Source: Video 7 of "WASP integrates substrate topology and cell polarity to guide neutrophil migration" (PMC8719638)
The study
The authors use HL-60 cells, a human neutrophil-like line differentiated with DMSO, to ask what the actin regulator WASP does in migrating cells. They image tagged WASP and compare wild-type cells with CRISPR knockout cells lacking WASP on different surfaces.

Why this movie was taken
It is the flat-surface part of a migration comparison; a companion movie uses a ridged surface. Left panel, labelled Wild Type; right panel, labelled WASP KO (two knockout clones were made; which one is shown is not stated). Grey is transmitted light. Nuclei are labelled with NucBlue for tracking. Coloured lines are cell trajectories lasting at least half the movie; track colour represents frame number. Magenta outlines around the cells are probably tracking marks (not explained in the caption). The surface is probably a fibronectin-coated flat control well. 37°C, 5% CO2; one frame every 45 s for about 1 h; clock in min:s. Scale bar stated as 10 µm; each panel is probably about 665 µm wide.

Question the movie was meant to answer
How does the migration of cells with and without WASP compare on a flat surface?

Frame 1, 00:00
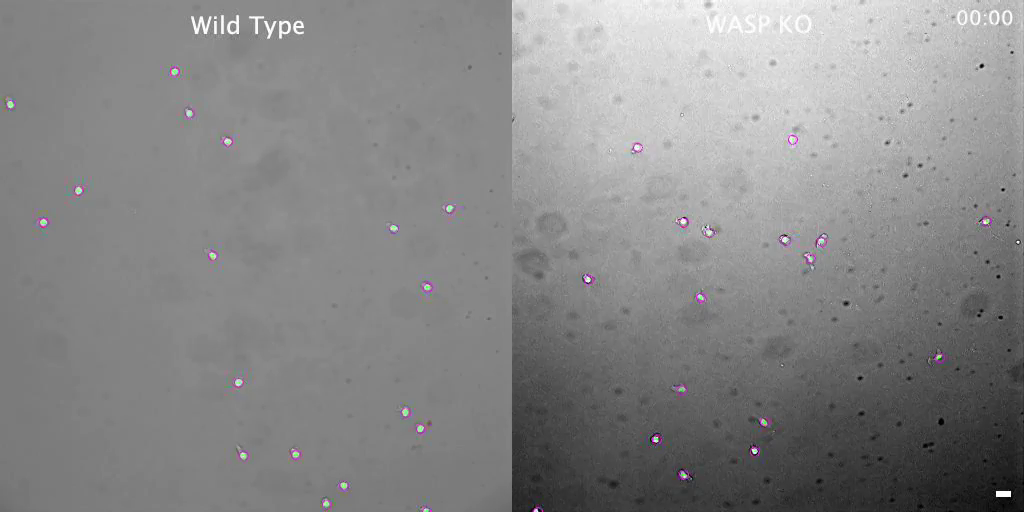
These are neutrophil-like HL-60 cells, built to crawl fast and change direction often. In such cells, Rac and the WAVE complex typically drive Arp2/3 to build branched actin that pushes the front forward, while RhoA and myosin II contract the rear. On a probably fibronectin-coated surface, integrins would supply grip. WASP, a blood-cell relative of WAVE, is activated by Cdc42 and also switches on Arp2/3. The comparison asks whether crawling needs WASP when the substrate is flat and imposes no ridges on the membrane. If WAVE-driven protrusion suffices here, knockout cells should still travel; if WASP is generally required, their paths should shorten or wander.

At time zero both populations are sparse, roughly 15 to 20 cells each and mostly separated, so collisions should influence movement little. NucBlue marks a compact nucleus in each cell. Several wild-type cells are already asymmetric, with a small extension or tapered process on one side of a rounded body, and several knockout cells also extend processes. Lacking WASP therefore does not abolish shape asymmetry, though uneven illumination limits comparison of shapes. A single frame cannot distinguish leading edge from trailing tail, and no trajectories exist yet, so speed and persistence remain open.

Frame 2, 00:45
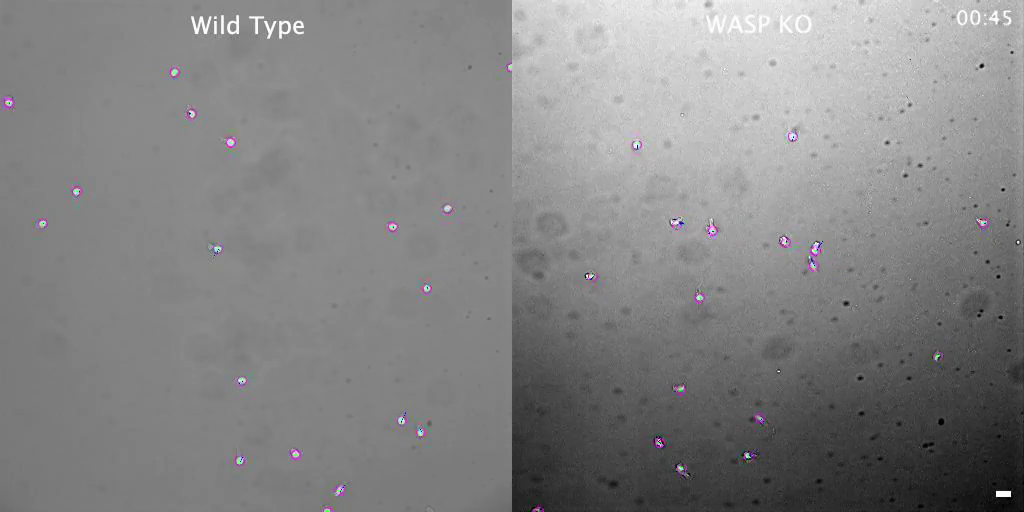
Cells in both populations are now crawling, so losing WASP does not prevent polarised movement on this flat surface, at least over one 45 s step. The fastest wild-type and knockout cells each shift roughly 10 µm, about one cell diameter, while others in both groups barely move. Because they go in different directions, drift cannot explain these steps.

Displacement now gives some processes an identity. One knockout cell near the centre moves toward the side that carried its extension, so that was probably its leading edge, while a low-lying wild-type cell moves away from its tapered process, probably a rear tail. Protrusion without WASP fits WAVE-driven Arp2/3 branching, though actin is not visible here. Another knockout cell lengthens its narrow process while its body shifts only a few micrometres, so it could be extending a front or retaining an attached tail. One step cannot rank the genotypes for speed or persistence.

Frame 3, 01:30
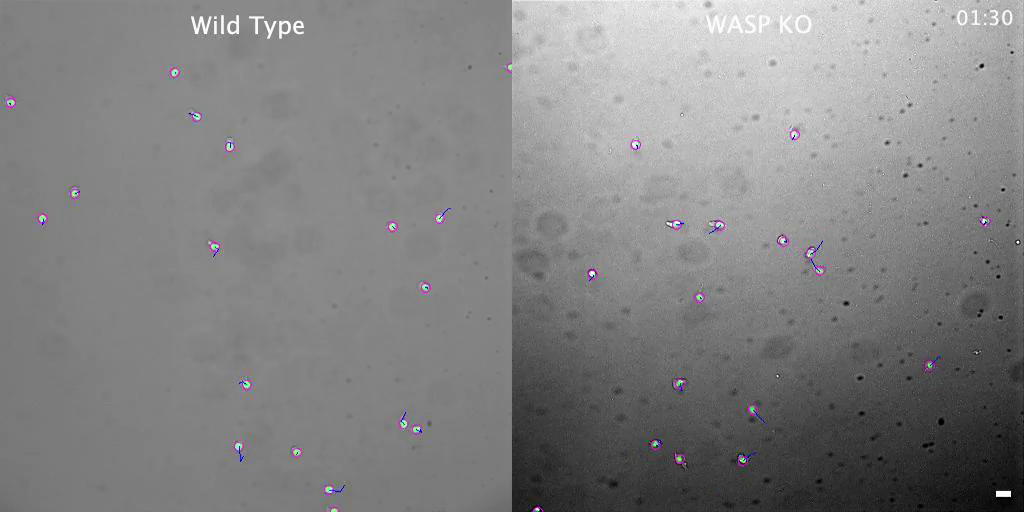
Both populations keep crawling, and the fastest WASP-null cells still roughly match the fastest wild-type cells: each moves about one cell diameter or slightly more in 45 s, while neighbours barely shift. Several knockout cells hold a similar heading over two steps, including the close central pair, so short-term polarity can persist without WASP here. Wild-type polarity is less steady: one cell near the bottom bends its path and speeds up, and the low-lying cell I read as trailing a tail reverses about 17 µm, back through the side that carried its process. That process has gone, so the tail was either pulled in or replaced by a new front.

The knockout cell with the narrow process, left unresolved earlier, now looks more like one with a retained tail. Its body moves about a cell diameter away while the process tip shifts much less, so the process swings behind it; rear adhesion with slow retraction would explain this, though neither is visible. Its neighbour does the reverse, extending a blunt process in the direction of its previous step while its nucleus nearly pauses. That is probably a front, pushed out before the body follows, consistent with WAVE-driven protrusion. Two steps remain too few to rank speed or persistence.

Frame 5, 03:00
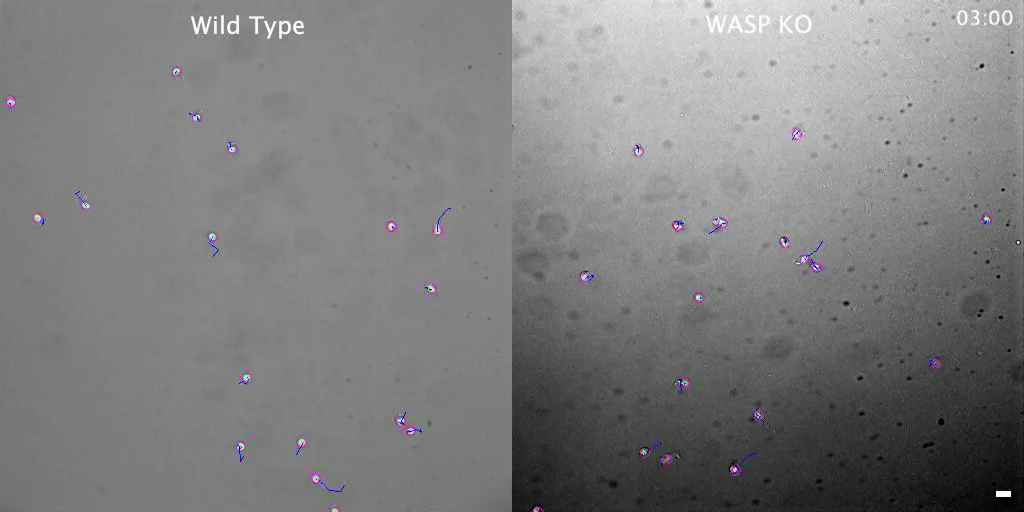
Both populations now switch between running and pausing or reversing, typical of unguided neutrophil-like crawling. A wild-type cell that had hardly moved accelerates away, while another near the bottom holds its course. Each covers about 20 µm in 90 s, against roughly 17 µm for the fastest knockout cells. That slight lead rests on very few cells. Reversals occur with and without WASP: two knockout cells double back on their paths, and an upper wild-type cell advances and then returns.

The paired knockout cells with processes stay ambiguous. The blunt process I expected the body to follow shortens and disappears while the nucleus stays near its place, so if it was a front, it has stalled or collapsed; actin growth or adhesion may have failed there. Its neighbour moves a little farther by 02:15 and then slips back as its trailing process becomes short and broad. A retracting tail would do this, and so would a body drawn back toward a process that is still anchored. Near the centre, another WASP-null cell keeps its heading with a process ahead of it, so a front can still be sustained.

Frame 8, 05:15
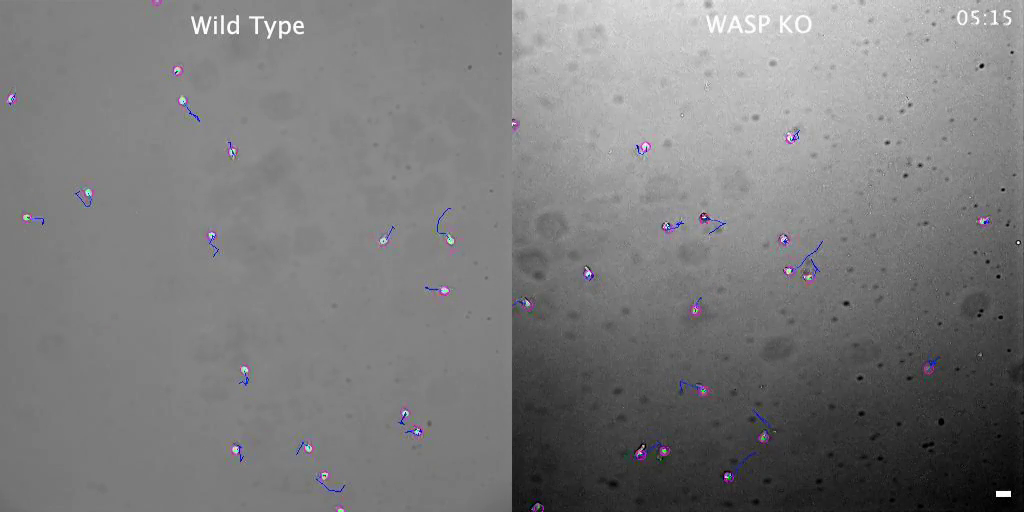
Both populations keep alternating runs, turns and pauses, and the small wild-type lead I noted earlier has gone. Over 135 s the farthest-moving wild-type and WASP-null cells each gain roughly 30 µm, so the fastest knockouts still keep pace.

The earlier wild-type leaders lose direction: the low-lying one halts and doubles back, and the one that accelerated slows and turns sharply. Others start running, including an upper wild-type cell, so speed looks like a passing state of each cell.

The central WASP-null cell with a process ahead steadily moves its body in that direction, roughly 7 to 10 µm per 45 s, supporting the reading of a working front. The paired knockouts change my reading of their processes. The cell whose blunt process vanished moves about 15 µm by 03:45 to where that process had pointed, so its polarity outlasted the visible front. Its neighbour reverses over the process I took for a tail: the process enlarges, the nucleus follows it for about 20 µm, and the cell pauses. The old rear therefore became the leading side, probably by WAVE-driven Arp2/3, or the body was pulled back to an anchored tail. A third knockout sprints with a process trailing, then nearly stops. Average speed and persistence remain undecided.

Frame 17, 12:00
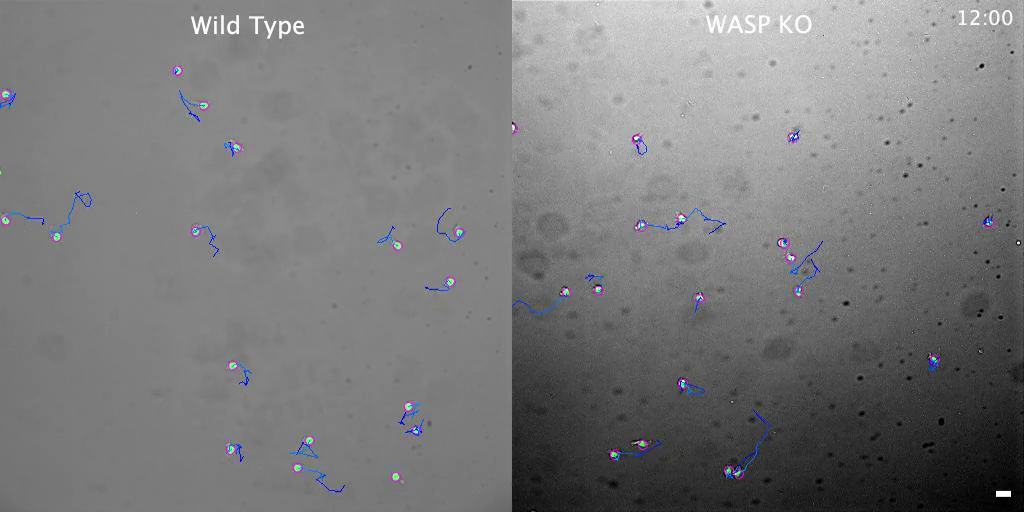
Both populations still mix long runs with stalls and reversals, so for nearly seven minutes WASP loss has not stopped sustained crawling on this flat surface. The farthest-moving wild-type cell, at far left, gains about 70 µm, mostly before 10:00, against roughly 55 µm for the best knockout runs. That lead again rests on one or two cells, and nearly stationary cells persist in both groups.

Front-rear polarity without WASP is durable but switchable. One knockout enters from the edge and keeps a broadly steady course. In the lower pair, one cell runs and stalls; its partner first moves away, forms a process on its opposite side, then moves back, consistent with a replacement front, probably built by WAVE-driven Arp2/3.

The central knockout whose front looked stable also stalls, elongates and turns toward a neighbour. Farther down, another knockout runs up beside a stalled cell, so contact may now influence a few tracks despite the sparse plating.

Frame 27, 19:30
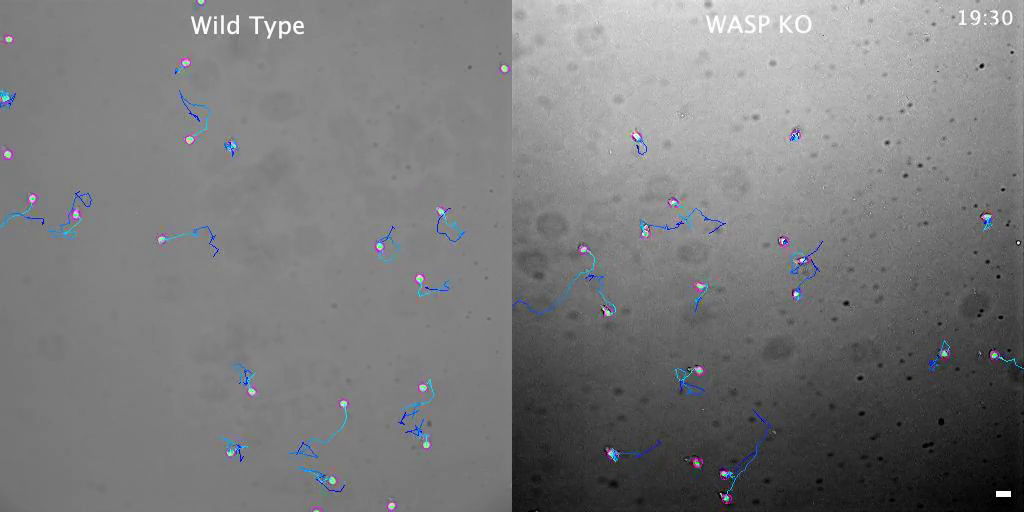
Both populations still alternate runs and stalls, but more WASP-null cells are resting: about 10 of 17 followed knockouts gain less than 15 µm in these 7.5 minutes, against about 4 of 16 wild-type cells. A typical wild-type cell gains about 35 µm and a typical knockout 10 to 15 µm. The fastest cells hide this, since the best WASP-null run gains roughly 75 µm and the farthest wild-type cell about 65 µm. Both sprints occur mostly before 17:15, then slow. WASP loss may therefore lengthen rests without capping speed, though one interval with so few cells could differ by chance.

The sprinting knockout, the mobile member of the lower pair, travels away with a thin process behind it, probably a tail slow to detach, while its partner stays put. The knockout that entered from the edge travels about 60 µm but curves back on itself, so WASP-null fronts can also reorient without stopping for long. The central knockout that had turned toward its neighbour meets it, then circles back, and in the lower doublet one cell moves off by 15:45, so contacts are transient.

I called speed a passing state, but that is too simple: two upper cells in each population still sit near their starting points, so some cells may be durably less motile or more strongly adherent, independently of WASP.

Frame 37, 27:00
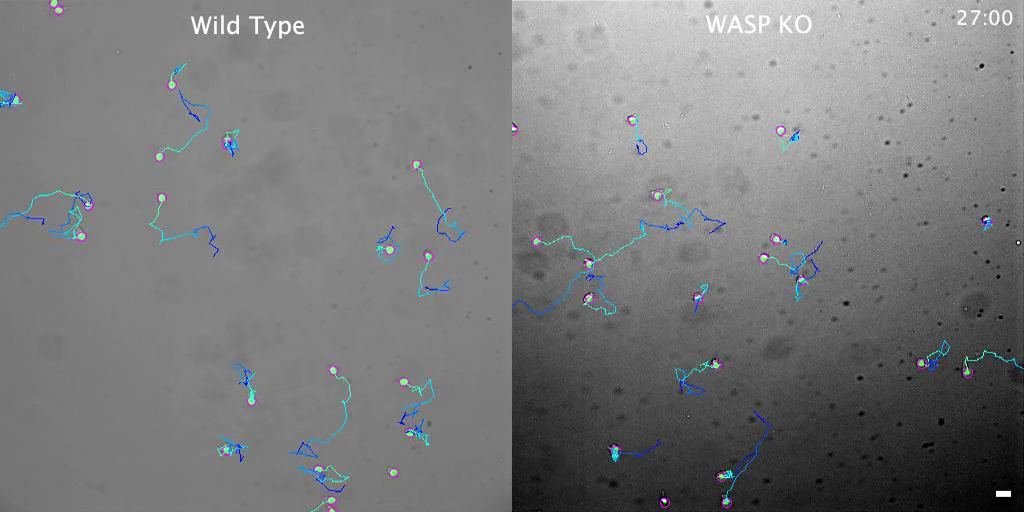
Both populations keep exchanging runners for resters, and the excess of resting knockouts has eased: a typical cell now gains 20 to 30 µm in either group, and few cells in either stay within 15 µm. WASP loss still sets no visible ceiling on flat-surface crawling. The longest knockout run, from the upper-central pair, gains roughly 80 µm, mostly before 24:45, and then slows. Two wild-type cells each gain about 70 µm, so the leaders remain comparable.

Within knockouts, front and rear keep their order. The long-distance runner has a pointed process on the side it came from, probably a retracting tail. A knockout to its left instead raises a process at 21:45 and then moves up and left, roughly where it pointed, as a working front would. WAVE-driven Arp2/3 is the likely source, though untested here. Two central knockouts come close and then separate, so any encounter is brief.

My idea of durably less motile cells weakens: both upper knockouts have now shifted about 20 µm, and one upper wild-type cell about 30 µm. A lower-left knockout that ran early still churns in place, suggesting that pauses can be long but follow mobility.

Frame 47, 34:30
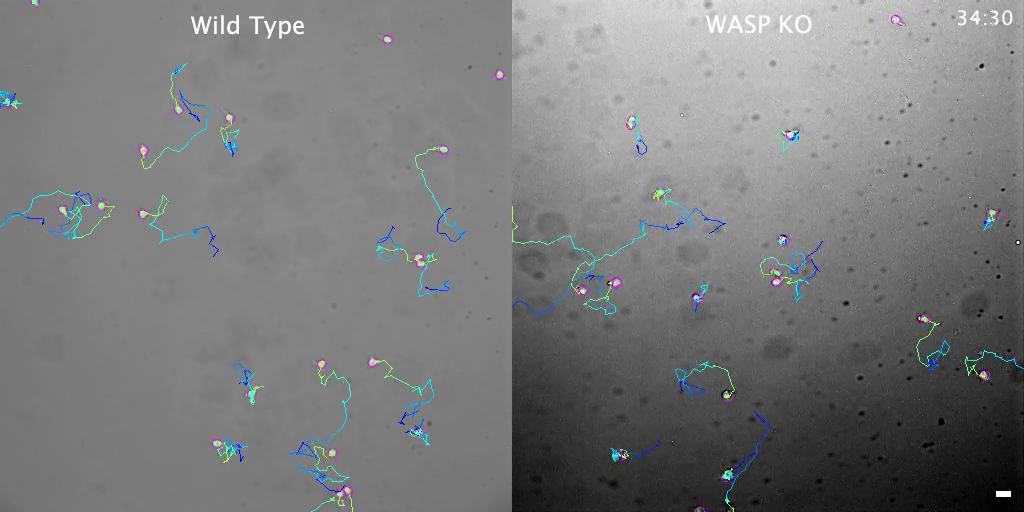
Both populations keep turning as often as they run, so lasting travel depends on how long each cell keeps one front. A right-hand knockout gains about 55 µm, mostly before 32:15, then hesitates and swings onto a new heading. The best wild-type cells gain slightly less, nearly 50 µm; one at the left runs to about 32:15, then partly doubles back. WASP-null cells can therefore still sustain and redirect a front here. More knockouts than wild-type cells again shift little, about half against a third, a smaller gap than at 19:30 and one that so few cells cannot establish.

The lower-central knockout runs until about 30:45, then stops. A process remains on one side before the cell rounds up, consistent with a front or tail withdrawing. Two central knockouts converge, as do two wild-type cells, so encounters may now redirect some tracks in both groups.

I discounted durably less motile cells too soon: one upper knockout has returned to its old territory, and confined tracks persist in both populations.

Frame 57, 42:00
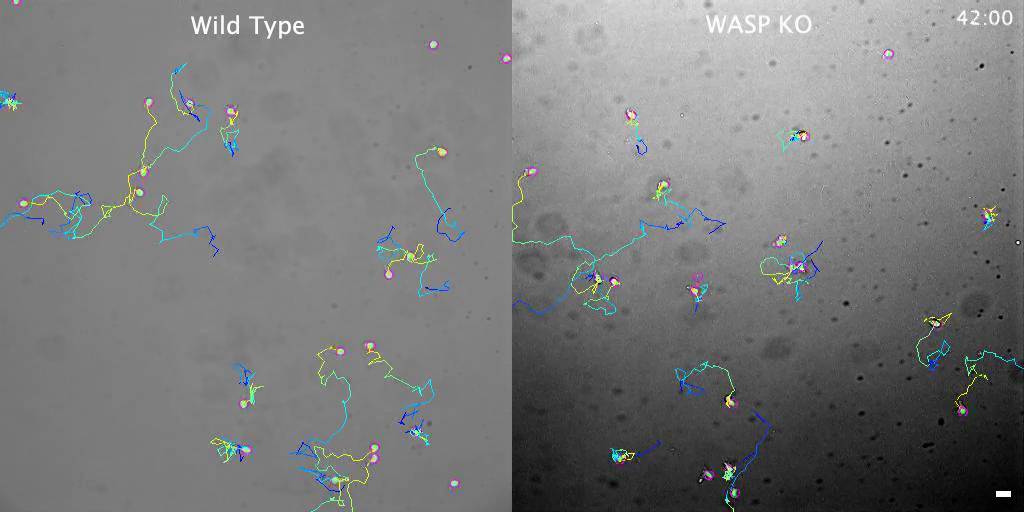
WASP-null cells can still sustain a run on this flat surface, but fewer seem to be running. One at the right travels about 55 µm, mostly after 36:45, close to the 50 to 65 µm of several wild-type runners. Most other knockouts stay confined, including one that repeatedly stretches and rounds nearly in place. This repeats the imbalance I noted before, so WASP loss may modestly lower the fraction of cells in a running state without capping speed. A few intrinsically adherent cells could produce the same pattern.

Persistence remains fragile: the right-hand knockout that swung onto a new heading runs until about 39:45, then doubles back, so its new front was soon lost.

Proximity now accompanies coordinated paths in both groups. Two wild-type cells at the left converge, then one takes much the route of the other; the central knockout pair also shifts together by about 30 µm. Contact or a secreted cue could explain this, as could chance.

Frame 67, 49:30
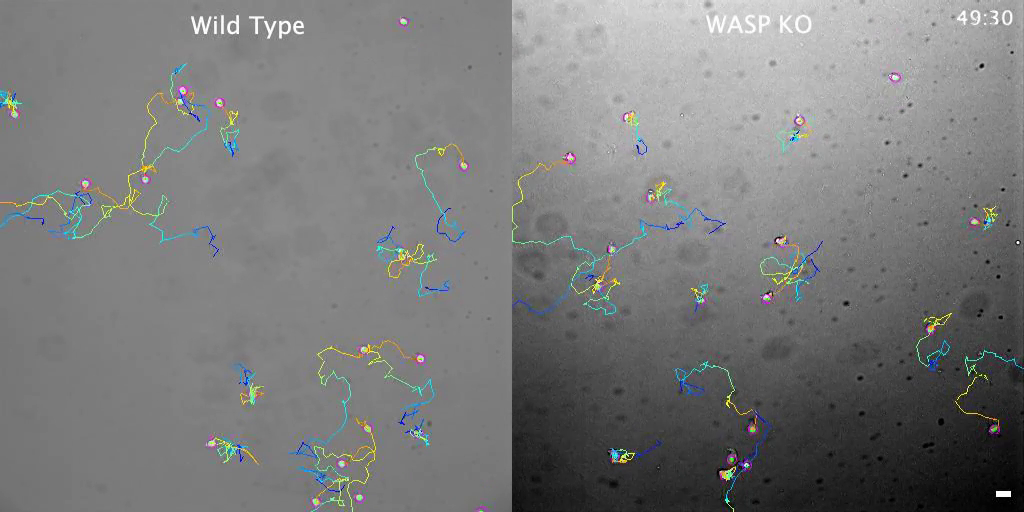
Resting WASP-null cells are running again, which weakens my suggestion that losing WASP lowers the fraction of cells in motion. The lower-central knockout that had stopped and rounded up travels about 45 µm, then turns by 48:00. The right-hand knockout stretches along its path and gains about 50 µm before slowing near 48:00, and one at the left steadily covers about 55 µm. So fronts can be rebuilt without WASP after a long pause, probably by WAVE-driven Arp2/3. The best wild-type runs are somewhat longer, about 65 to 70 µm, but few cells account for that lead, and confined cells persist in both groups.

Proximity does not keep cells together. The central knockout pair splits in nearly opposite directions, one cell reaching another neighbour, the other moving about 55 µm away. Two lower wild-type cells meet near 43:30, then one departs while the other lingers. The coordinated paths I noted were therefore brief, consistent with transient contact or chance.

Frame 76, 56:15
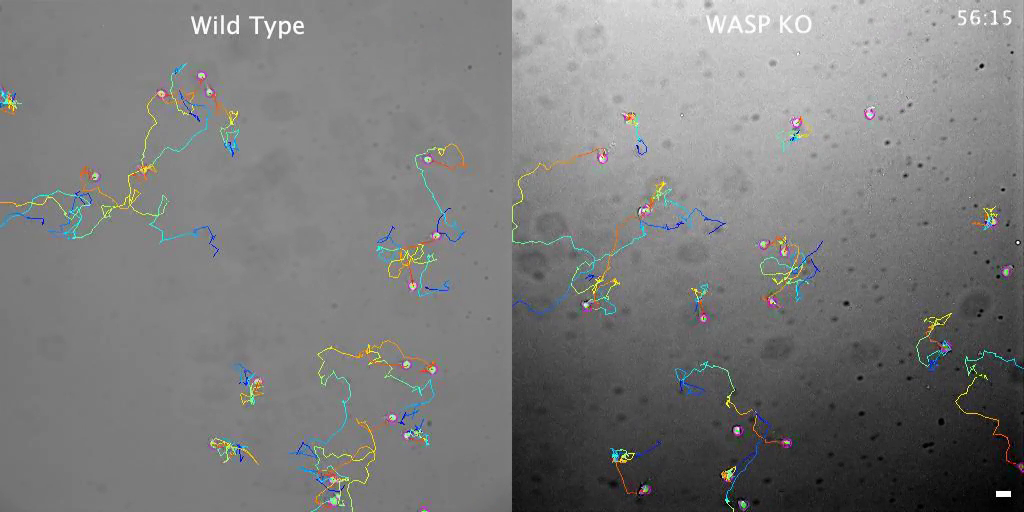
Long-resting WASP-null cells keep re-entering a running state. The lower-left knockout, confined since its early sprint, breaks away by 51:45, covers about 55 µm and slows after 54:00, which argues against a fixed immotile class. In this interval the share of running cells is about equal with and without WASP, so if WASP loss favours resting, the effect comes and goes. The right-hand knockout continues for about 60 µm, and one at the left travels about 65 µm in nearly constant direction until it reaches a neighbour. The best wild-type run, in the lower group, is about 60 µm, so the two genotypes remain comparable.

Fronts still switch with or without WASP: an upper-right wild-type cell doubles back about 45 µm, and a right-hand knockout turns and slows. Close pairs also dissolve in both groups. The upper central knockout doublet has separated by 54:00, and two wild-type cells part in different directions, so any adhesion between neighbours is weak.

WASP therefore looks largely dispensable for crawling here, probably because WAVE-driven Arp2/3 suffices, though subtle differences need population averages.

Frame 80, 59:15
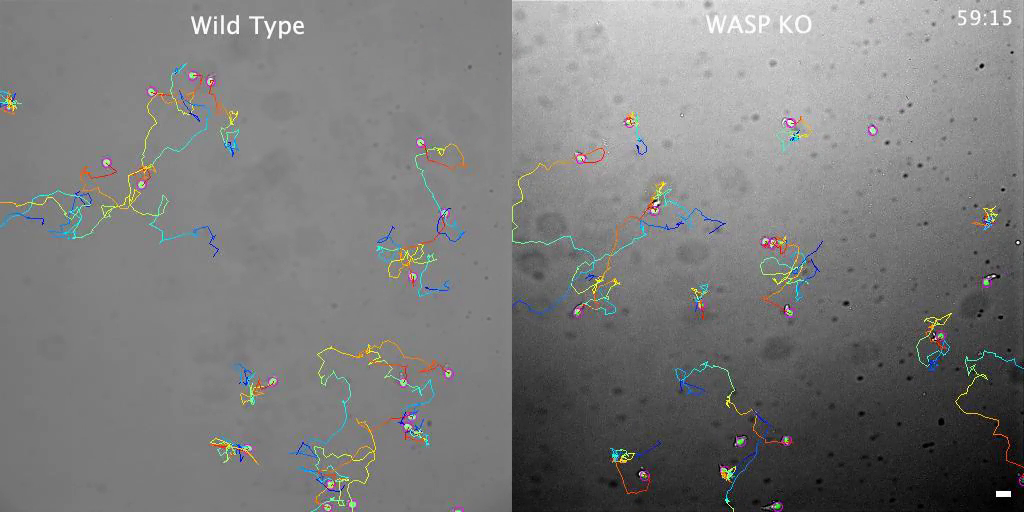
In the last 3 minutes most cells in both populations turn or make short moves, and neither genotype stops crawling. Among wild-type cells, a right-hand one covers about 30 µm and a long-confined lower-left one crosses nearly 50 µm of its old territory. Among WASP-null cells, one near the right edge covers about 30 µm and the upper-left one loops back by a similar distance, losing the steady heading it had kept.

WASP-null cells still repolarise. The cell in the middle of the field reverses about 18 µm, and the lower cell of the central group turns sharply away with a process behind it, probably a retracting tail. Its two neighbours come together as the lower-central runner stays parked.

Over the hour, cells with and without WASP both ran, paused, reversed and restarted, so flat-surface crawling does not need WASP, probably because WAVE-driven Arp2/3 suffices. Averaged over followed cells, 3-minute speed is about 4.8 µm/min with WASP and 4.2 without, with overlapping spreads. With so few cells, modest differences in speed or persistence remain possible, and the companion ridged surface tests whether membrane deformation creates a need for WASP.

